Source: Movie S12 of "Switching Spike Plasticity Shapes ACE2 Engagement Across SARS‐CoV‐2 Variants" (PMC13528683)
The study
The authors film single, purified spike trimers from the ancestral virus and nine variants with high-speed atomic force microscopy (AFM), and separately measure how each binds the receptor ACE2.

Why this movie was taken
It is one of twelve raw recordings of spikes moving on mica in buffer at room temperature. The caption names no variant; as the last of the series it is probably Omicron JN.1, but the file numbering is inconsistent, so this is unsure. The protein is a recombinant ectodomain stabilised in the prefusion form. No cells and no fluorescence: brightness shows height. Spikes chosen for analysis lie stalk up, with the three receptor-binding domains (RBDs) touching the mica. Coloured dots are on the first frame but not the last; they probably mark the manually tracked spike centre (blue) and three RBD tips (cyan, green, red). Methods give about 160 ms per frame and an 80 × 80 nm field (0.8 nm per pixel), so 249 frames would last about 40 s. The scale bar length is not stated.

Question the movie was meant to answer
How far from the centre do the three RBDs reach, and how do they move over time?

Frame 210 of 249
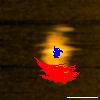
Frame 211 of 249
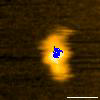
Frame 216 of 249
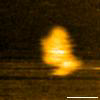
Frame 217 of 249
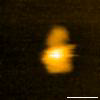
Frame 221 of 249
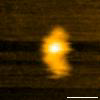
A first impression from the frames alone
The stretched spike is about 37–43 nm long, which seems too long for an intact spike lying on its side. Seen: the particle is roughly 23–27 nm across while compact. It becomes about 37–43 nm end to end at frames 211, 213, 221 and 249 (80 nm field), with a low lobe at each end and a tall core between. Established: a prefusion ectodomain is roughly 15–20 nm long, depending on how much stalk is kept. Inference: a fallen intact spike plus tip broadening would probably be shorter and would not put low lobes on two opposite sides of the core. Two S1 arms splayed in opposite directions, or a partly opened trimer, fit the length better than simple tipping. This goes beyond the notes, which left the two readings equal.

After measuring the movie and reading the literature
Stretched spike is not unusually long
A single coronavirus spike protein lengthens from about 27 to 35-40 nm late in this movie, but spikes in four of five other movies reach that length at least some of the time, so length alone does not show that it has come apart.

What cannot be settled comes first. Height is uncalibrated, so toppling and arm extension cannot be separated, and two tests I ran on which domain forms the new lobe went against my first reading.

The change itself is real, in one spike and one event. While compact the particle is about 27 by 24 nm. At frames 210-211 it lengthens to about 40 nm at nearly constant width, then shortens to about 35 nm. The increase holds at absolute and peak-relative thresholds. The scale is secure: an identical bar in Movie S1 is labelled 25 nm.

The inference that this is too long for an intact spike fails. By the same measure, 21 of 40 frames sampled from five other movies are at least as long as this movie's late median. They come from four movies (S1 7/8, S8 2/8, S9 8/8, S10 4/8). S11 has none, so the length is common, not universal. Late dot-free frames of S8 give 36.3 nm against 37.1 here. The paper's mean RBD reach of 15-22 nm already allows two opposed arms to span 30-40 nm.

Tipping is not excluded by length or by lobes at both ends. Zhu et al. 2022 describe a sideways pose with stalk and all RBDs on mica. My crude model gives 32-41 nm for a 20-24 nm spike on its side. The top lobe stays within 0.5 nm while the bottom arm wanders 2.4 nm, which suggested a pinned stalk. But in S11 two of three tracked RBD tips were just as still, and here the cyan RBD tracks had entered 55% of the later lobe zone by frame 191. The lobe is 12.8 nm wide, broader than a bare stalk should look and compatible with an RBD or a glycan-coated stalk. It is also taller, relative to the core, than my model expects for either. No fall in peak height could be shown. I put toppling at about 45%, opposed arms at about 40% and a partly opened trimer at about 10%. The cause is therefore inferred, not seen.

Summed display height rises 15-29%, which speaks against a whole second spike but not a small fragment. With no other particle in view, a tip change is unlikely but not ruled out.

The authors' tracks end between frames 199 and 214, so this stage is probably outside their statistics. The figure panels could not be opened. Beyond Zhu et al., what is left is one filmed shape change of unproven cause. The length argument for a splayed trimer should be dropped.

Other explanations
STILL STALK UP, two RBD arms pointing in opposite directions (about 40%). For: Table S6 mean reach is 15-22 nm per RBD, so two arms span 30-40 nm; points (a), (b) and (d) above; S1 tip-to-tip distances of 33-47 nm, 7 usable frames. Against: the abrupt joint change at frame 210 and, if this is JN.1, a mean reach of only 15.3 nm. PARTLY OPENED OR S1-SPLAYED TRIMER (about 10%). For: the source text notes open prefusion forms; the left side becomes erratic from frame 200 and the core streaks at 210-216; lobes are tall. Against: uncleaved stabilised construct, no piece leaves, slow re-shortening; length does not discriminate. SECOND MOLECULE OR DEBRIS (about 3%): +15-29% display height is too little for a second spike but a small fragment is not excluded. TIP CHANGE OR DISPLAY ARTEFACT (about 2%): contrast alone fails because the length rises at absolute and peak-relative thresholds; the ends move independently; no second particle in view to rule out a tip change.

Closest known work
PMC9789309 (Zhu et al. 2022; opened, passages), nearest. Same: group, method, stalk-up and sideways poses on mica, RBD reach 10-20 nm, simulated AFM images. Differs: the poses are given as separate configurations; the passages read describe no switch in one spike. Left as new: at most one filmed abrupt shape change in one spike, cause unproven. PMC13528683 (source; opened): reach statistics imply 30-40 nm spans. PMC10543594 (not opened; opening of abstract): two trimer species of spike ectodomain by chromatography. PMC7883093 (not opened): S1 adsorption by HS-AFM.

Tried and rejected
My earlier arguments that the top lobe is too still for an RBD and lies where no arm pointed were tested and dropped (S11 tips equally still; cyan tracks cover 55% of the zone). Gain from background noise: too weak. Early dot tracking: only 2-8 usable frames per movie. Trail spans in a check include centre drift and, in some movies, stray pixels, so only the very small S11 values are used. First length measure included dots; replaced. Splayed-arm simulation unreliable for the 24 nm body. Literature searches 31, 33 and 36 found nothing closer.

